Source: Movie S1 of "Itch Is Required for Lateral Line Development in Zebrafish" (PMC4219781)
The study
The authors use morpholinos to reduce two zebrafish genes for the ubiquitin ligase Itch (itcha and itchb), and test what this does to early development, including the posterior lateral line. This sense organ is built from a primordium of about one hundred cells that travels along the body.

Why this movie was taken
It is the control example for a set of time-lapse recordings comparing control, ITCH mRNA-injected, itchb morpholino and rescued embryos. It shows a living, anaesthetised control embryo (vehicle-injected, per the main text) at 28 hpf, embedded in agarose. The cldnb:lynEGFP transgene puts green fluorescent protein on cell membranes and labels the primordium, neuromasts and interneuromast cells. Single panel, spinning-disk confocal, assembled from stacks of 1 µm steps. The caption gives 60 min in total; the methods say one image every 3 min, but the file has 16 frames, so the exact interval is unsure. No clock or scale bar is visible.

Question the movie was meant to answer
How do the primordium and its cells behave over about an hour in a control embryo?

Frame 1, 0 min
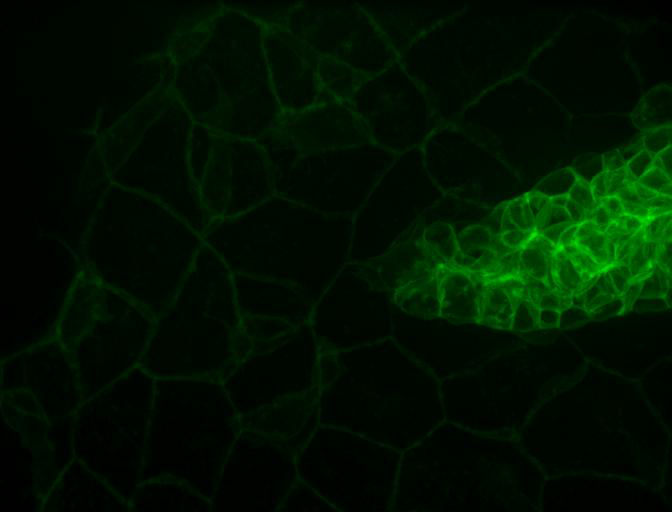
The posterior lateral line primordium is a cohesive group of about a hundred cells that crawls beneath the skin from behind the ear toward the tail, leaving behind clusters that become neuromasts, linked by strings of interneuromast cells. In other work, cells sense the chemokine Cxcl12a through Cxcr4b at the front, while Cxcr7b at the rear removes the ligand, so the group makes its own gradient. Wnt signalling keeps leading cells proliferative and mesenchyme-like; FGF signalling behind them drives apical constriction into rosettes, the future neuromasts. The study asks whether Itch, a ubiquitin ligase that marks proteins for sorting or degradation, affects this system; this control sets the normal behaviour.

The primordium is intact and tightly packed, its cells outlined by membrane lynEGFP. Its tapered end is probably the front: no interneuromast string extends from it, and faint, thin membrane sheets reach out ahead of the compact cells. Direction must await movement. Just behind, wedge-shaped cells converge on a bright point, as expected where apices gather in a rosette. A few rounder cells near the tip may be preparing to divide, though one frame cannot show this. The large, weakly labelled polygonal cells are probably overlying skin, which provides stationary landmarks for measuring migration.

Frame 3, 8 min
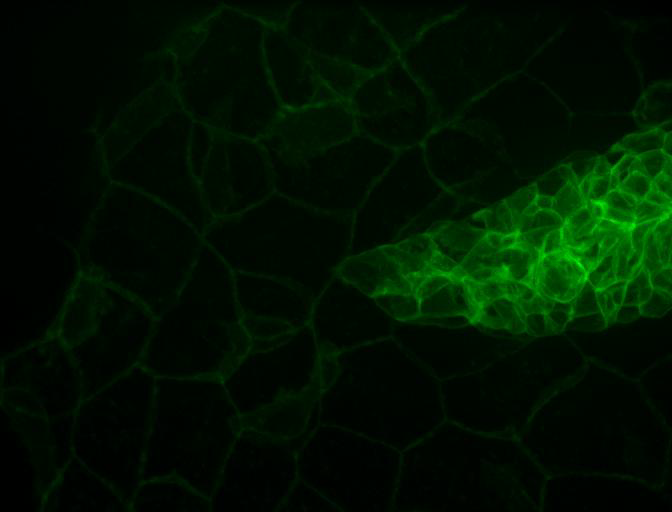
The primordium is migrating as one tissue, and its tapered end is confirmed as the front: the tip, the cells behind it and the rosette-like focus all advance while the skin cell junctions stay in place. At the tip, the faint sheet that reached ahead of the compact cells is now occupied by brighter, well-outlined cell bodies. This fits leader cells extending lamellipodia, gripping the substrate and pulling their bodies forward, probably through Cxcr4b signalling and actin, neither of which is labelled here. The rosette-like focus keeps pace but becomes less sharp, perhaps because its apices lie at another depth.

Behind the tip, one cell rounds up by 4 min to become clearly larger than its neighbours, and stays round at 8 min while carried forward with the group. It is probably entering mitosis, when cortical tension and osmotic swelling make a cell spherical. No cleavage furrow is visible yet, so division remains a prediction.

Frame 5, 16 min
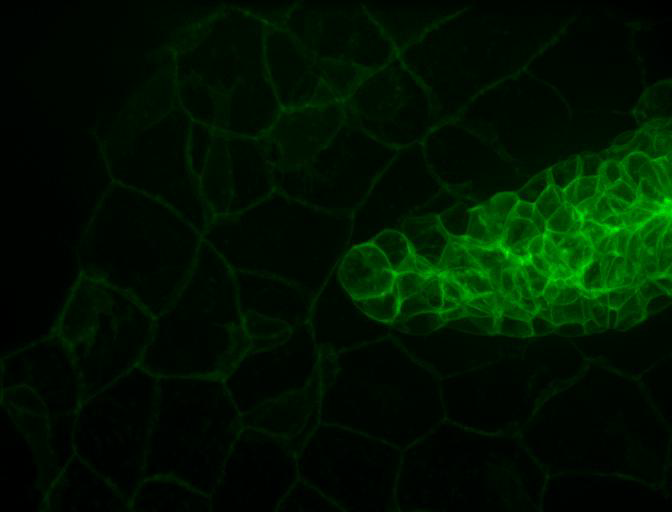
The primordium keeps migrating while its leading cell changes shape. Cells just behind the tip move forward past the fixed skin junctions as fast as before, or slightly faster, but the outermost edge stays where the thin sheet had reached at 8 min. The bodies are therefore filling ground the sheet already covered, and the taper becomes a blunt, rounded front. Foremost cell outlines sharpen by 12 min, and by 16 min one large, nearly spherical cell occupies the tip, about as big as the cell that rounded earlier. It is probably entering mitosis; in other work, proliferation occurs in both leading and trailing zones (PMC7841142). A rounding leader would withdraw its lamellipodia, which could explain why the edge stops extending although the group does not stop. A simple protrusion retraction, or a slight change in imaged depth, could also contribute.

The earlier round cell loses its single clear outline by 12 min, and smaller cell profiles lie near its position by 16 min. Division would fit, but no furrow or unambiguous daughter pair is visible. The group stays cohesive despite these changes. Membranes also converge brightly behind the leading cells, possibly early apical clustering, but overlapping cells could produce the same picture.

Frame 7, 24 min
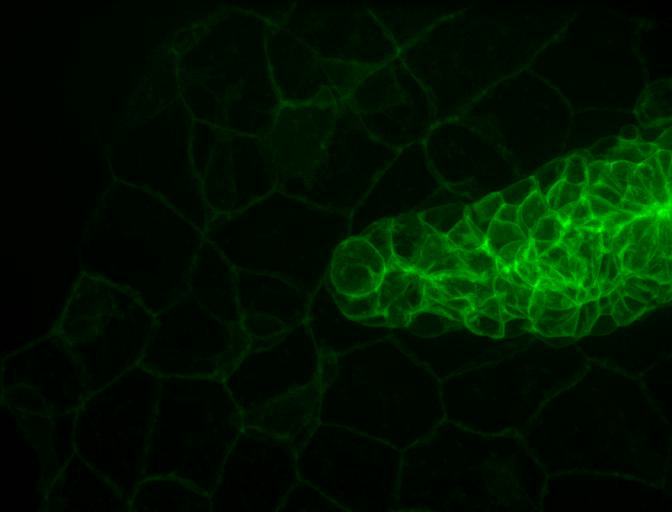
A cell inside the primordium has probably divided while the group keeps moving. At 20 min two rounded cells sit side by side with a thick, bright partition between them, exactly where the cell that was round at 4–8 min should have been carried. Each is about four-fifths as wide as that cell, close to what halving its volume predicts. By 24 min the pair has lost its round outlines, as re-spreading daughters would. The furrow itself was not caught, so overlapping neighbours remain possible.

The tissue advances at nearly its earlier pace, slightly slower toward the rear. The outer edge barely moves until 20 min and then edges ahead, as the bodies behind reach it; faint flank cells fill the notch behind the tip, and the outline becomes smoother and broader. Cadherin-based adhesion could keep the group together, and follower cells probably supply their own traction: in other work they extend lamellipodia too (PMC7688310).

The tip cell stays spherical, and by 24 min a second curved membrane lies within its outline. This could be cytokinesis, but an overlapping neighbour in the stack would look similar. The group moves at its usual pace around this rounded leader, so rounding does not block migration; neighbours may be pulling or pushing it along. Further back, wedge-shaped cells radiate from a bright focus that is coming into view at the rear edge of the field. It is a different convergence from the early one near the front, and probably the apical centre of a rosette.

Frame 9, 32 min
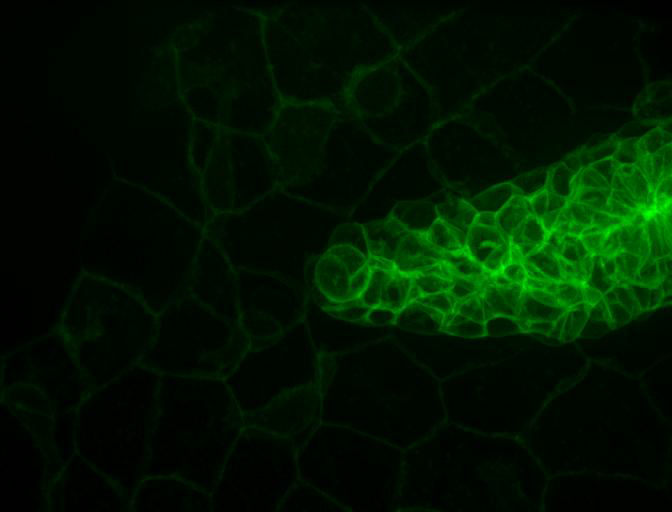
The primordium advances steadily as one unit. Cells in the leading third cover similar ground from 24 to 28 and from 28 to 32 min, at the pace they have kept since the start, and the round leader and outer edge move with them. Cells near the rosette move somewhat less, so the group lengthens slightly while adhesion holds it together.

The leading cell stays spherical. Its inner curved membrane is gone at 28 min, when bright points lie inside the cell, and a curve reappears on its rear side by 32 min. A completed division septum should persist, so this weakens the cytokinesis reading at 24 min; a cell still in mitosis with an overlapping neighbour fits better. Farther back, a large cell now holds a bright internal arc, possibly reorganised membrane or a furrow.

A skin cell beside the primordium also draws in its outline at 28 min and is a smooth ring by 32 min, probably entering mitosis. Meanwhile, the rosette focus comes fully into view, with wedge-shaped cells converging on it, so epithelial order travels with the group.

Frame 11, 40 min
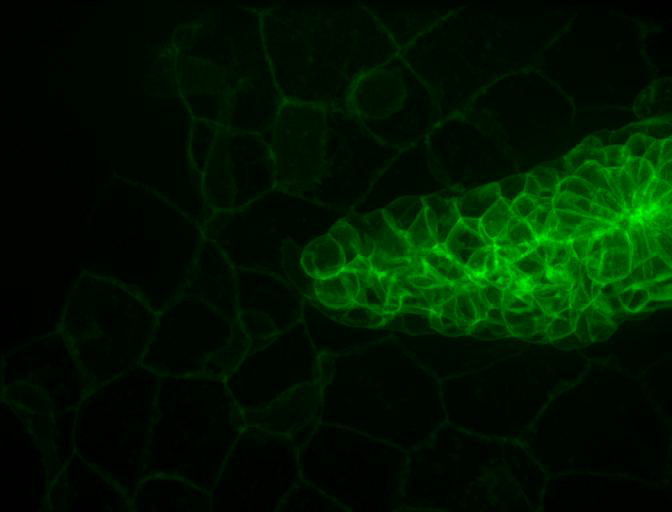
The leading cell has probably divided while the primordium kept migrating. It is still one large sphere at 36 min, with a curved membrane inside; by 40 min two smaller rounded cells sit side by side in its place. The clearer of the two is about three-quarters as wide as the sphere, close to what halving its volume predicts. The leader was round for about 20 min, which matches the 21 min that mitosis takes on average in other zebrafish embryos of similar age (PMC4527282). This supports division, although no furrow was caught and a neighbour coming into view could mimic it.

Cells behind the tip advance at about the same pace in both steps. Faint membrane sheets now extend ahead of the round cells, probably lamellipodia of neighbours or of re-spreading daughters, so traction at the front need not wait for both cells to flatten.

The rosette's wedge-shaped cells come more fully into view, still converging on their apical focus. A large rounded cell beside it may be another mitosis. The bright arc noted at 32 min has gone without a clear daughter pair, which weakens the furrow reading, and the ring-shaped skin cell has not divided.

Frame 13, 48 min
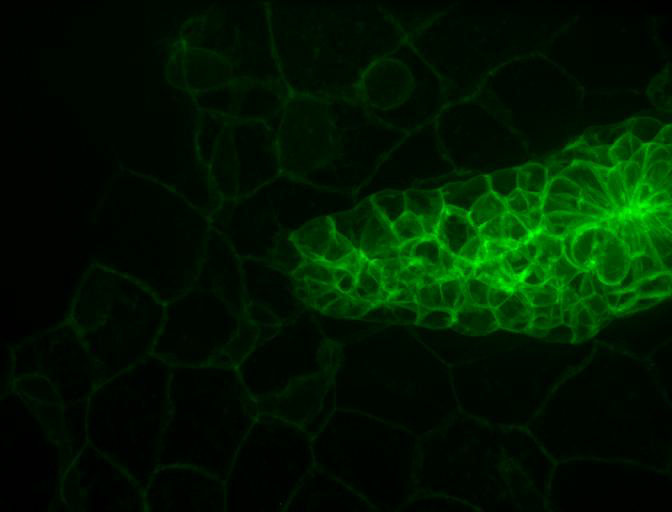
The primordium keeps migrating while its leading cells regain a migratory shape. The two rounded cells at the tip become angular by 48 min, with fine membrane projections ahead of them. This fits daughters flattening and regripping after mitosis, and supports division at the front, though their identities cannot be followed with certainty. The whole embryo slips backward once, between 40 and 44 min, by about as much as the primordium advances in one step, so the tip only seems to halt there. Measured against the skin junctions, leading cells advance about equally in both steps, so remodelling of the front does not slow them.

The large round cell beside the rosette now gives a clear sign of division. Still single at 44 min, it becomes two joined, curved bodies with a cleft and a bright membrane point between them by 48 min. This is probably cytokinesis, although overlapping cells remain possible. Neighbouring wedge-shaped cells still converge on their focus, so the rosette apparently tolerates division without losing its order. The ring-shaped skin cell remains undivided about 20 min after rounding, which is still compatible with an ordinary mitosis.

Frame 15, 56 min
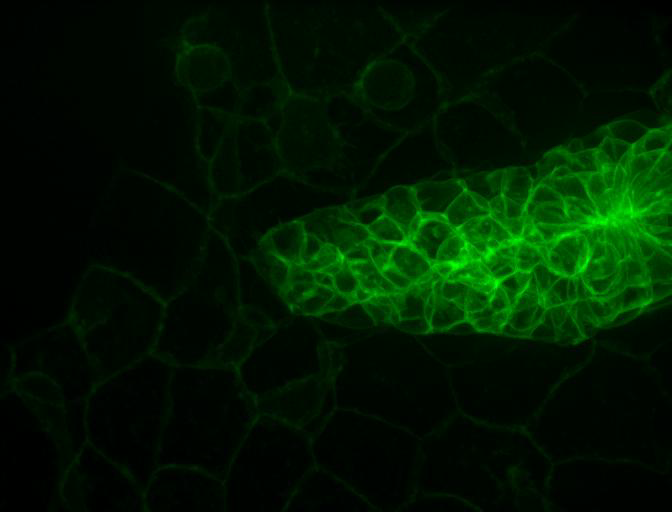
The primordium keeps migrating, slightly faster than before, and goes on lengthening. From 48 to 56 min the leading cells advance at a fairly even pace past the stationary skin junctions and gain more ground than the cells around the rosette, as they have since about 20 min. The front becomes more pointed again, with faint membrane sheets ahead of angular leaders. This fits leaders regaining traction, probably through actin-driven lamellipodia, while adhesion keeps followers attached.

Beside the rosette, the cleft cell now appears as two rounded profiles separated by a bright, curved membrane. This partition persists through 52 and 56 min as the pair moves forward, which strengthens the cytokinesis reading, although the rear profile is fainter and may lie deeper. Wedge-shaped cells still converge on their focus, so epithelial order survives both migration and probable division.

A second skin cell rounds up while the earlier ring stays undivided; mitosis, extrusion or a specialised skin cell are all possible.

The control thus combines steady advance with cohesion and probable proliferation. Neuromast deposition cannot be judged, because the trailing end lies outside the field.

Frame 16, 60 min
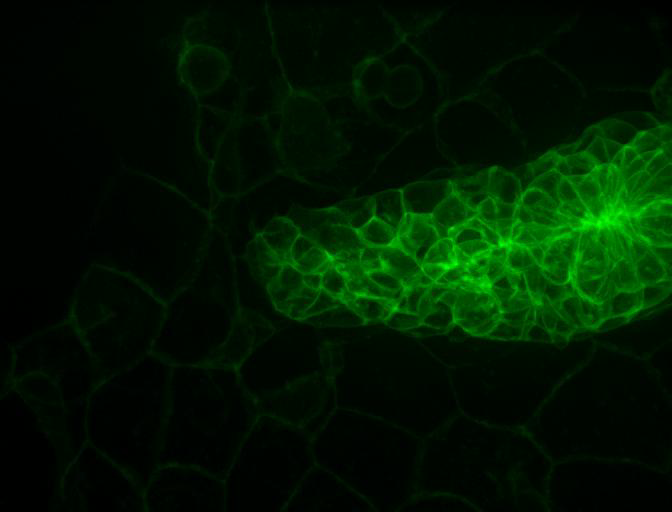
The primordium ends the hour still migrating as one cohesive tissue. Its leading cells and the cells behind them advance by similar distances past the nearly fixed skin junctions, and the rosette focus slightly less. Faint, scalloped membrane sheets fan out ahead of the compact leaders, as expected for lamellipodia gaining traction.

Beside the rosette, the bright partition persists, and its two flanking cells become less round, the rear one lengthening toward the apical focus. This strengthens division and suggests daughters regaining epithelial shape within the rosette. Farther forward, membranes converge on a compact point, possibly a nascent apical focus, although overlap could mimic it. A large round cell now stands out at the flank nearby, perhaps entering mitosis or simply coming into view.

One round skin cell has become two joined, curved profiles with a cleft between them. That favours mitosis for this cell over the alternatives listed at 56 min; the other round skin cell stays single.

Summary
The primordium migrates toward the tail as one adherent tissue: leading cells reach forward while followers keep epithelial contacts and form rosettes. In other work, a self-generated Cxcl12a gradient guides it, and Wnt and FGF maintain its leading and rosette-forming zones; this movie labels only membranes.

From 0 to 8 min the group advances behind faint membrane sheets, probably lamellipodia. By 16 min a tip cell withdraws its sheet and rounds, so the outer edge holds still and blunts, but the cells behind it never slow. At 20 min a bright partition separates two rounded cells where one large round cell had been at 4–8 min, probably its daughters. Two smaller cells replace the round leader at 40 min, again probably daughters, and the front regains angular leaders and protrusions by 48–60 min. A rosette enters at the rear edge of the field from about 16–20 min, is clear from 32 min and travels with the group; the early convergence near the front is a different one. A cell beside the rosette probably divides at 44–48 min, and the partition persists to 60 min.

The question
In this control, the primordium migrates persistently and steadily, stays cohesive, keeps epithelial order and probably proliferates as it moves. The movie answers the question partly. Migration and cohesion are clear: comparing 0, 16, 32, 48 and 60 min, and allowing for one slip of the embryo between 40 and 44 min, the tip passes roughly one and a half skin-cell widths, nearly three diameters of the rounded leader, and no cell visibly leaves the group. Leading cells gain slightly more ground than those around the rosette, so the group lengthens a little. In other work, wild-type primordia also move at constant velocity (PMC11459259). Rosette order is clearest at 32, 48 and 60 min. Division is likely at 8–20, 36–40 and 44–60 min, but overlap in depth prevents certainty. Absolute speed, deposition and total cell number remain unknown, because scale, exact interval and the trailing end are missing. The study's morpholino example moves only about a tenth as far, and its mRNA and rescue examples about 70%, but with one embryo per condition this control cannot show Itch's role.

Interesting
1. The leader stays spherical for about 20 min, yet the group advances at its usual pace throughout. A leader in mitosis probably loses its own traction while neighbours carry it. I am fairly sure of the timing, but not of the cause. Nuclear and actin reporters, with ablation or mitotic arrest of single leaders, could test this.

2. A cell beside the rosette probably divides without disrupting it, and one apparent daughter lengthens toward the apical focus by 60 min. Daughters may rejoin the rosette through inherited polarity or contacts. I am moderately sure of division, less of reintegration. Histone, ZO-1 and membrane markers in three dimensions could follow daughters and test spindle orientation.

3. One skin cell rounds up at 28–32 min and becomes a joined pair at 60 min, each about four-fifths of its width, as halving the volume predicts. A skin cell in the rescue example does the same after a similar wait. This is probably mitosis, only somewhat longer than the 21 min average from nuclear envelope breakdown in other embryos (PMC4527282), and rounding may start before that. I am fairly sure of division; the second round skin cell is still unexplained. Histone and ionocyte markers would separate mitosis from a specialised cell, and lower-light controls would test for light stress.

